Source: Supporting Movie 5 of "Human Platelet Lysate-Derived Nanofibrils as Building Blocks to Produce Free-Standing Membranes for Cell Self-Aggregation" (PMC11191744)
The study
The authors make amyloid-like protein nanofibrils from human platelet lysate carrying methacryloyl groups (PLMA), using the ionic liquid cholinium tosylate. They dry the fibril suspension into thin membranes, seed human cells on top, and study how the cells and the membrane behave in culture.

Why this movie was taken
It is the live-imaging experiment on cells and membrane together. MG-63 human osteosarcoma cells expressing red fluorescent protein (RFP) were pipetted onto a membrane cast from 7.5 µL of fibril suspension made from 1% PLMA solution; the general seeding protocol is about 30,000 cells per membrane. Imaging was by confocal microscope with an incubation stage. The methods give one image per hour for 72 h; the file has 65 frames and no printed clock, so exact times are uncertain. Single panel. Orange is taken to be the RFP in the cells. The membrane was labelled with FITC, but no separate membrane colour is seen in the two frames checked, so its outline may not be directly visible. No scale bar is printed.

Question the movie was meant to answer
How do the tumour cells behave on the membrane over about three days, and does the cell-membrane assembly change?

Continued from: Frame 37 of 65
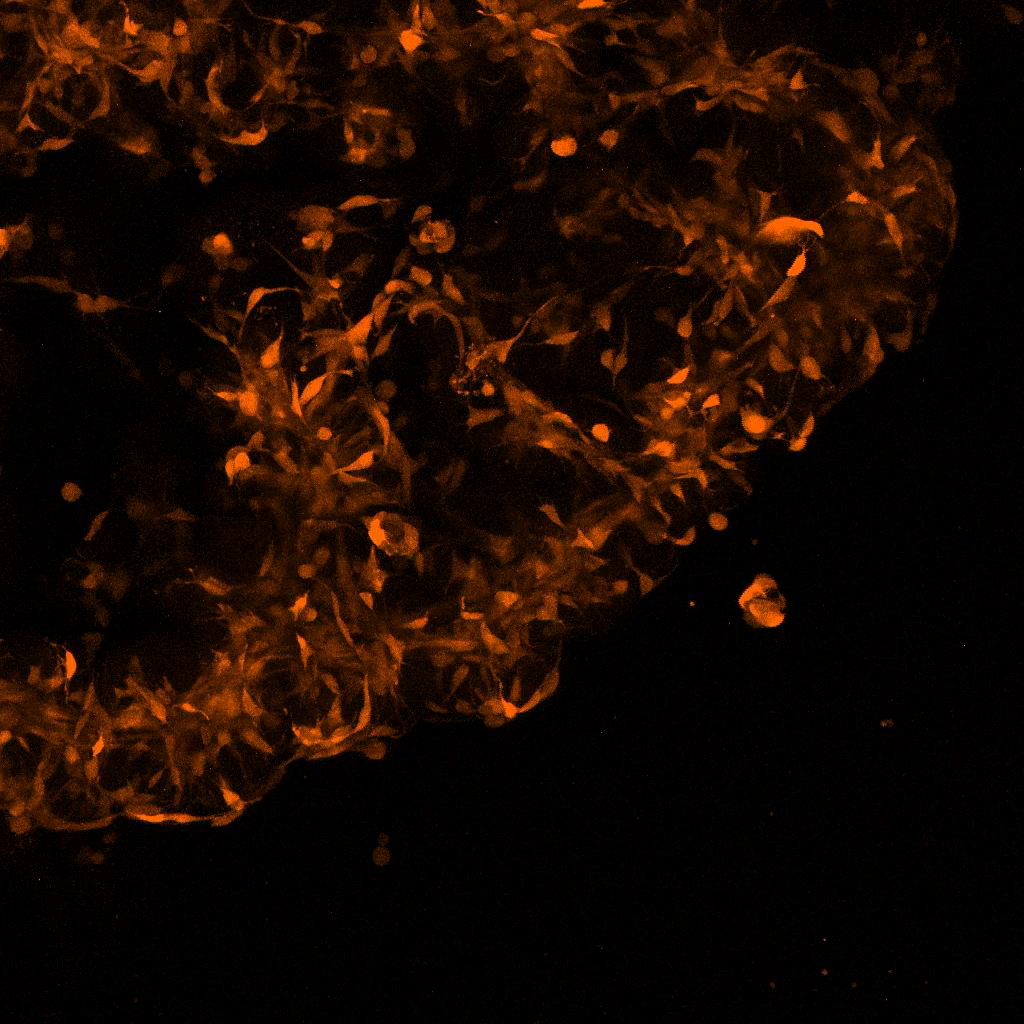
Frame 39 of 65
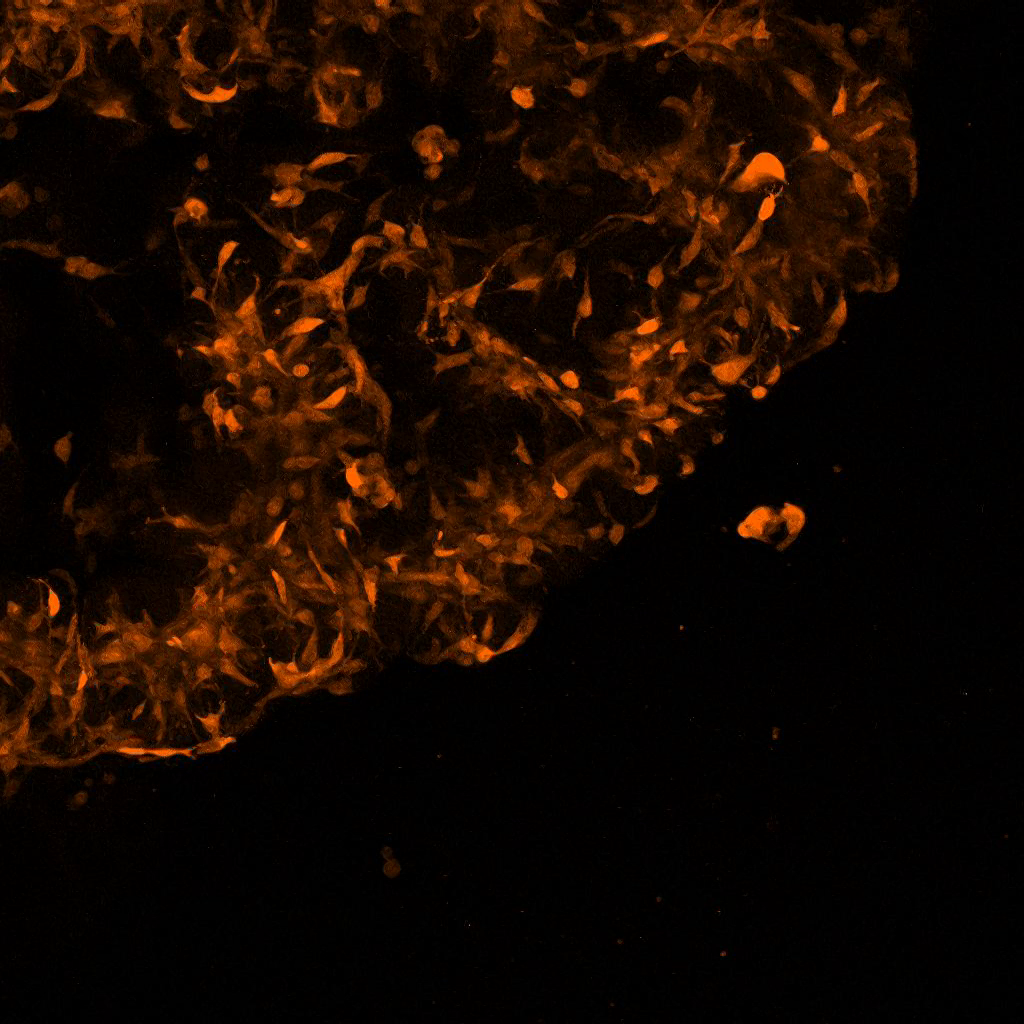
The MG-63 network is replacing links as its sheet slowly tightens. Most movement is a shared shift; beyond it, opposite parts of the sheet come only about 3-4% closer. The long arched cell joining the chain to the dying cell pulls back, leaving shorter, star-shaped cells, probably by losing adhesions at its far end. Nearby, a thin process between an interior cell and the shoulder mat becomes a longer, thicker strand, and a rounded cell below it stretches into a spindle. The dying cell's granules thin out, so its remains are probably dispersing.

A single round cell inside the sheet turns pointed in the last step, suggesting that some cells are still only now spreading. The captured cluster opens into a ragged group but travels with the sheet, so its hold may be firmer than the last note suggested. The cluster above the cords and the one outside drift together relative to the sheet, as expected for unanchored cells carried by medium; the outside one opens into an arch, perhaps by turning. No clear division is visible.

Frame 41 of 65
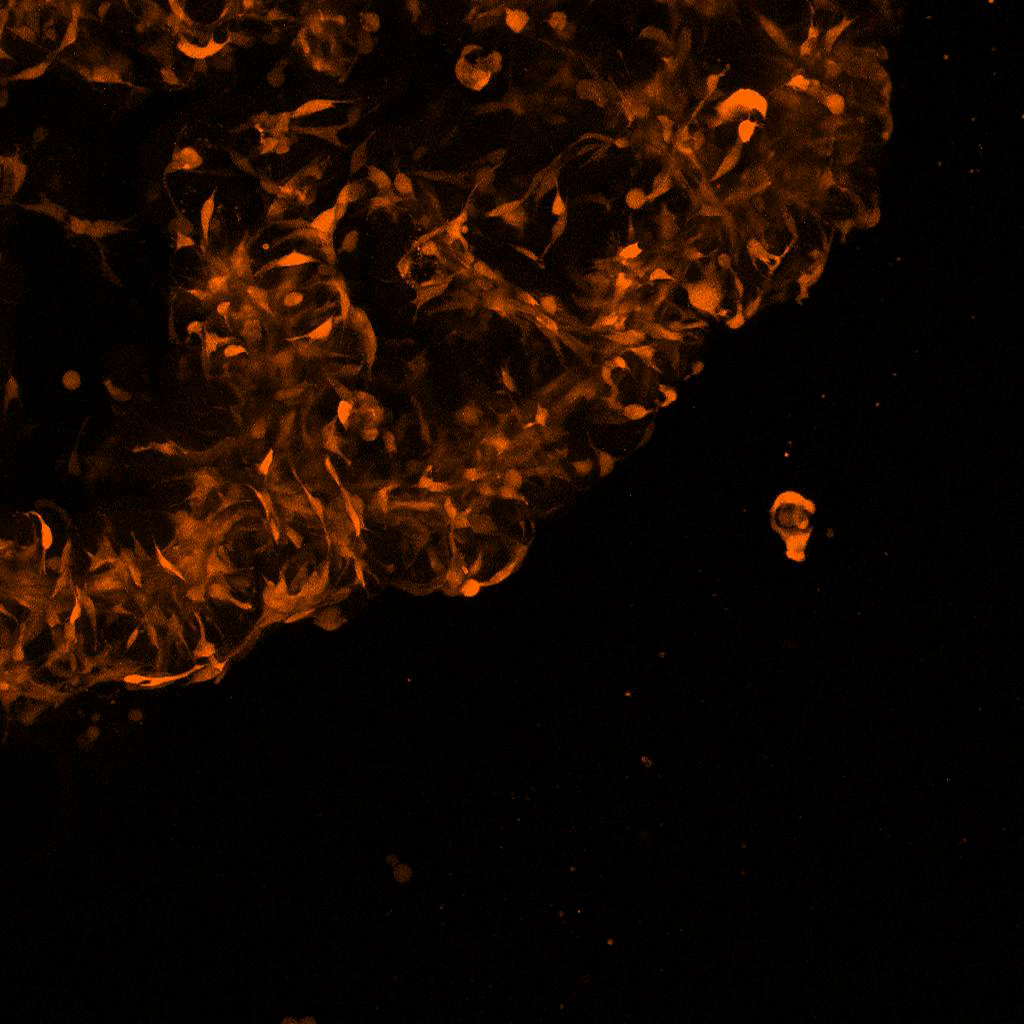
The MG-63 network is still drawing its sheet in, only about 2-4% closer across opposite sides once the shared shift is removed, while cells gain and lose grip locally. An oval cell in the mat behind the shoulder becomes angular, and an interior spindle lengthens its lower process toward a thin neighbour. The opposite also occurs: a spindle nearby gathers into a ball with one remaining tail, and part of an edge-aligned cell on the lower rim becomes a bright, round body. Such rounding could precede mitosis or follow adhesion loss; no daughters are visible yet.

Two recent readings need correction: the newly pointed cell is a sphere again, so its spreading was not stable, and the suspected dying cell's granules persist around a small dark pocket bordered by cells. Neighbours may be clearing this debris, but uptake is not shown.

The two loose clusters still move independently of the sheet, but no longer together, so one uniform flow cannot explain both.

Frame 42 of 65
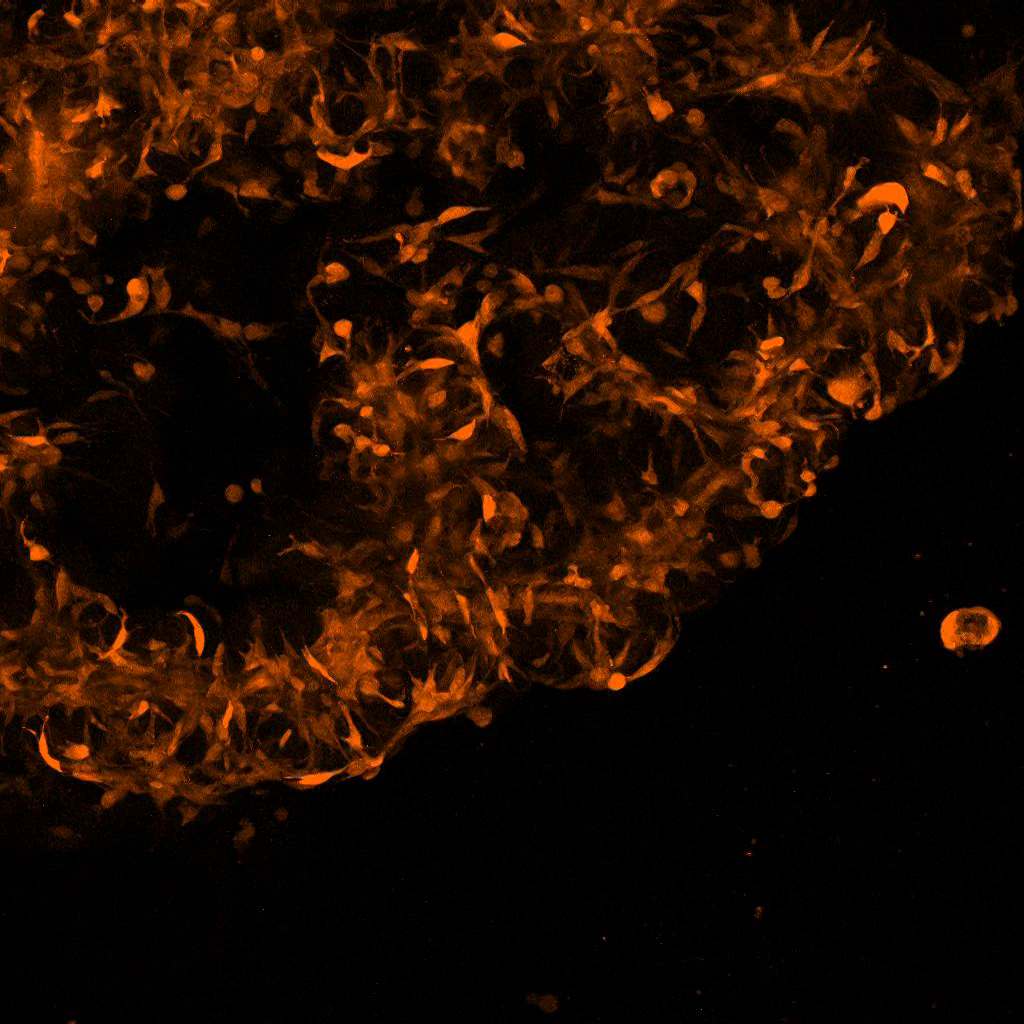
The MG-63 network keeps shortening its sheet at an unchanged, slow pace. Nearly all displacement is one rigid jump, which debris off the sheet shares, so the field was recentred; beyond it, opposite parts of the sheet close by a little over 1%, much the same as in each recent frame. The jump brings more of the far cell-rich band into view, with empty space past its corner, so the sheet appears to be a cell-dense border around a dim, sparse interior crossed by thin strands. That would fit a margin curling up around a lower, out-of-focus centre, though cells could simply be scarce there.

Local grip still varies. A bright angular cell behind the shoulder smooths into a rod, an elongated cell near the lower rim rounds up, and an interior spindle shortens toward an oval as the nearby sphere shifts closer. The balls noted last time stay round without clear daughters, so mitosis remains unproven. The dying cell's granules persist around their dark pocket.

Both loose clusters slip relative to the sheet again; the outside one moves farther away and pulls in its tail, still unanchored.

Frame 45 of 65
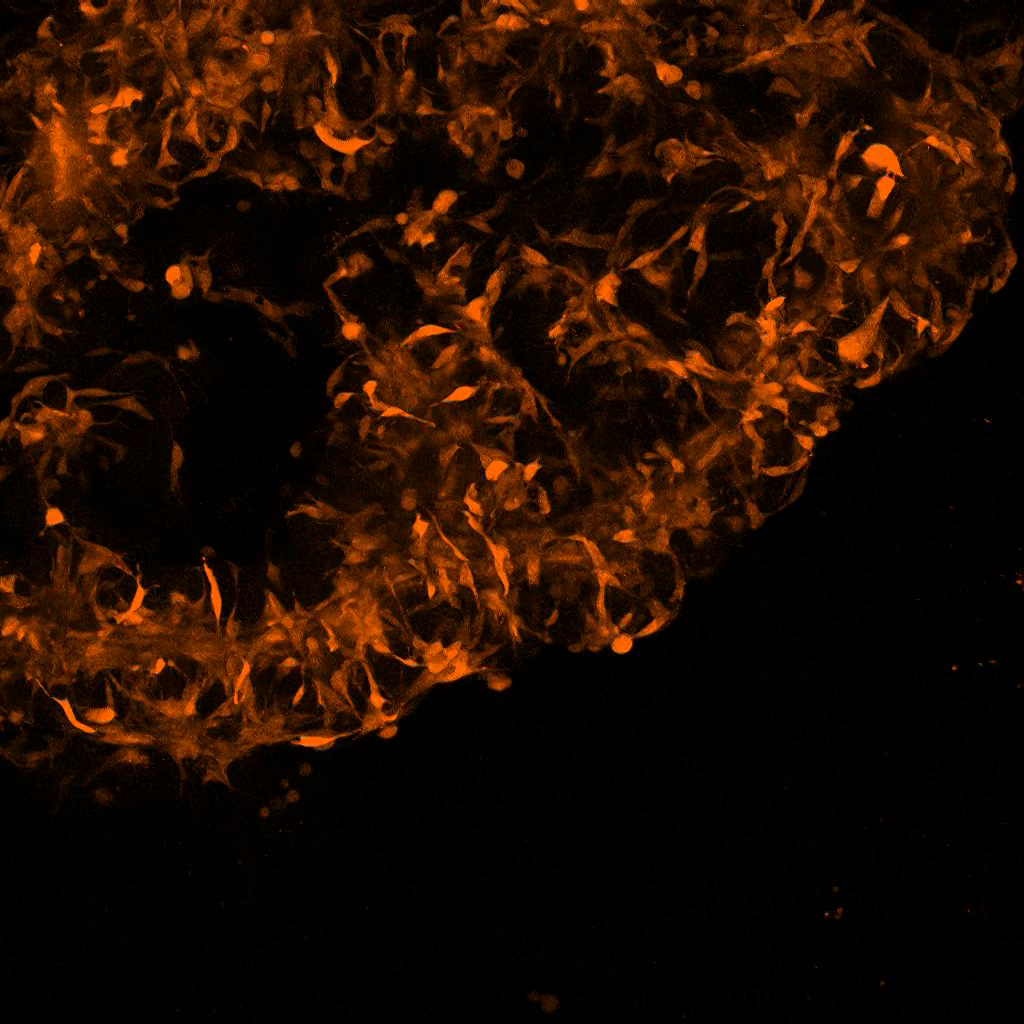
The MG-63 network goes on contracting without a pause, and the shortening now concentrates around its sparse interior. The shared shift aside, the outer sheet closes only about 1-4%, but the band across the interior gap steps towards the central aggregate, and some cells on facing sides end about 10-15% closer. This fits traction drawing mats and strands inward, though inward curling would look similar.

Grip is also improving locally. A round cell in the central aggregate lengthens steadily into a spindle, and the large ball near the shoulder rim becomes a wedge with a pointed tip, as expected when adhesions form and the cortex comes under directed pull. On the chain below the central aggregate, a thick cell end thins while a fine strand reaches further towards the lower mat.

The cluster above the cords now keeps its place relative to neighbours and looks flatter, so it has probably attached. The outside cluster instead leaves the field, still unanchored. The lower-rim ball stays round without daughters, which argues against ordinary mitosis if frames are roughly hourly.

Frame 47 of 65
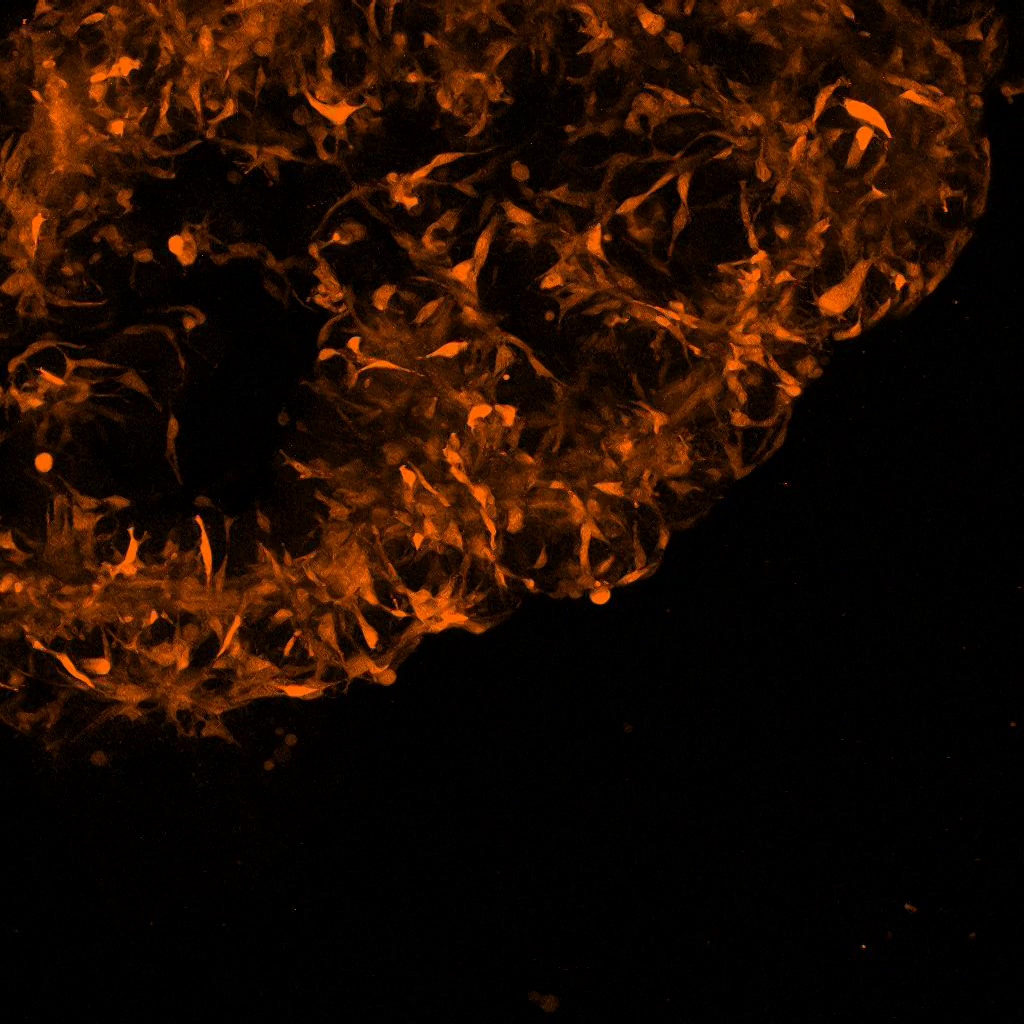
The MG-63 network is still tightening the sheet, opposite sides closing by about 2-3%, while its whole visible part retreats. A faint object off the sheet stays fixed; if it is stuck to the dish, the shared movement is real sliding, not field recentring, at least in this interval. Displacement grows toward the lower rim, as expected if the sheet is drawn toward a region beyond the field.

Anchorage keeps turning over. A bright spindle near the central chain gathers into a compact, curved body, and an angular cell in the sparse interior becomes a smooth sphere, through lost adhesion or possible mitotic entry. Conversely, the cap-shaped cell by the shoulder elongates.

The round cell beside the gap becomes a ragged knot in the last step, suggesting blebbing and a second dying cell, though no death marker confirms it. Two facing cells below the chain resemble daughters, but were already separate and moved closer, so this is contact, not observed division.

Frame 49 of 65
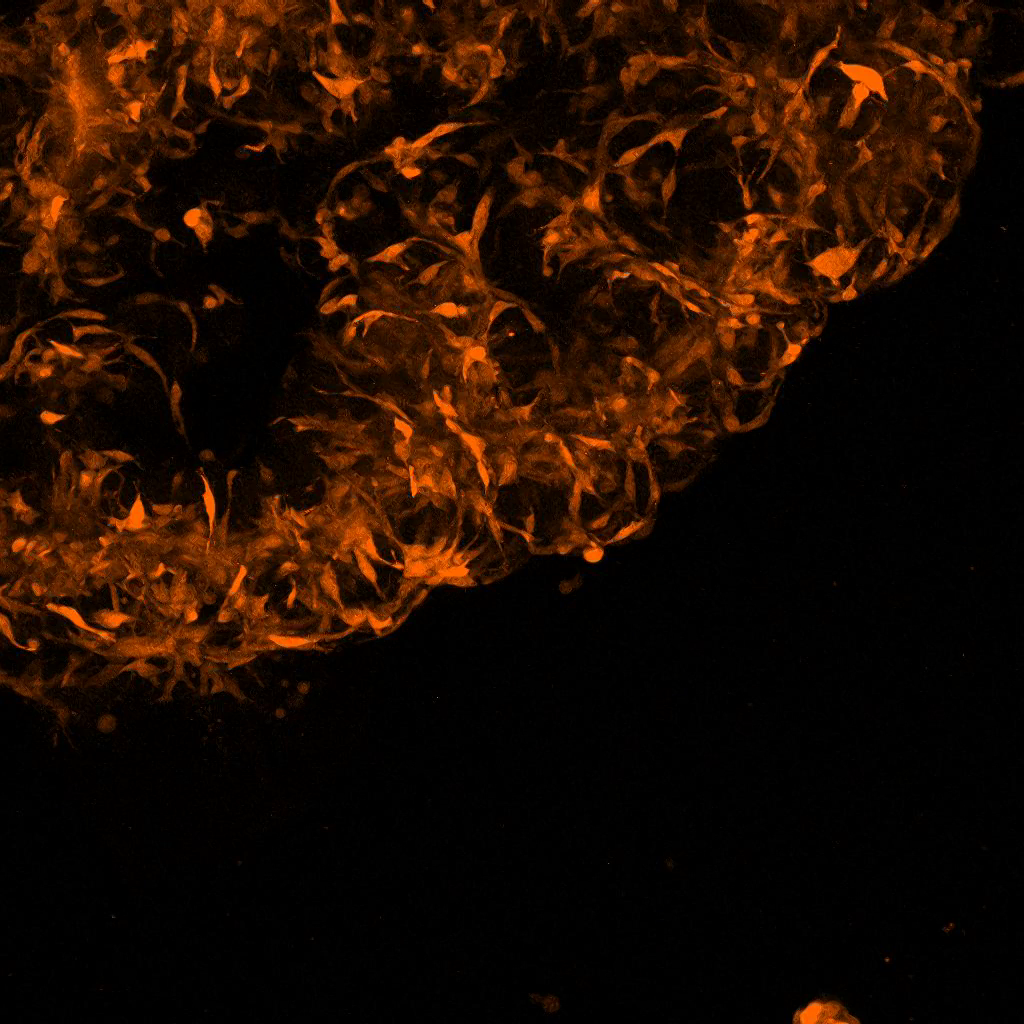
The MG-63 network is still drawing the sheet in: opposite sides close by about 3-4%, and the sparse interior gap narrows more, by about 6% along its length and perhaps twice that across it. The whole visible sheet also retreats, lower rim fastest, while the faint off-sheet object again stays put, strengthening the case for real sliding.

Several rounded cells regain tension. The interior sphere becomes pointed, then a small wedge without a visible second daughter, so temporary loss of adhesion now looks likelier than mitosis. The large pear-shaped shoulder cell spreads into several points, probably by forming adhesions in new directions, and cells on the lower rim stretch into a more continuous edge cord, which could carry tension along the margin.

The facing pair below the chain becomes one bright body, probably by overlap or one cell leaving focus. The suspected second dying cell fragments no further, weakening that reading. New rounded clusters appear off the sheet, presumably unanchored.

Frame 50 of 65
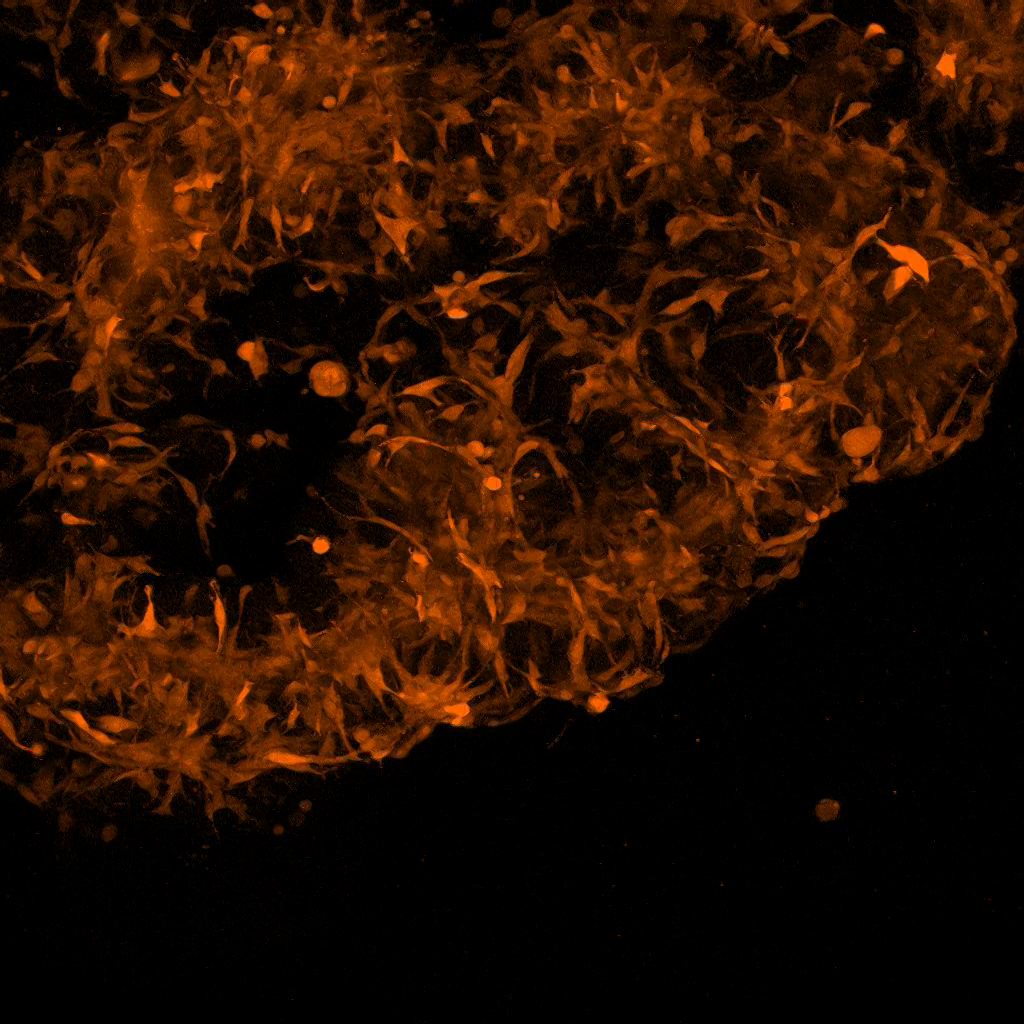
The MG-63 network keeps its sheet compact while several cells suddenly lose their spread shape. The sheet swings back into the field and turns about 4-5 degrees. Stage recentring alone would not rotate it, so the sheet or dish physically moved, and the outside debris no longer matches well enough to tell which. Beyond that motion, opposite parts end only about 1% closer, the same slow step as before.

The star-shaped cell on the central chain becomes a bright sphere, a bright ball replaces the pointed cell at the gap edge beside a thin tail, and the shoulder cell becomes a smooth oval, so its multi-pointed spreading was not stable. Adhesion loss probably lets cortical tension round them. Rounding together hints at a shared disturbance, perhaps handling of the dish, though mitotic entry remains possible; no daughters are visible. Imaging depth or brightness changes in the same step, so cells that appear new here may only have come into view.

A large, lobed sphere appears beside the gap, probably a loose cluster carried in, since no precursor is visible there.

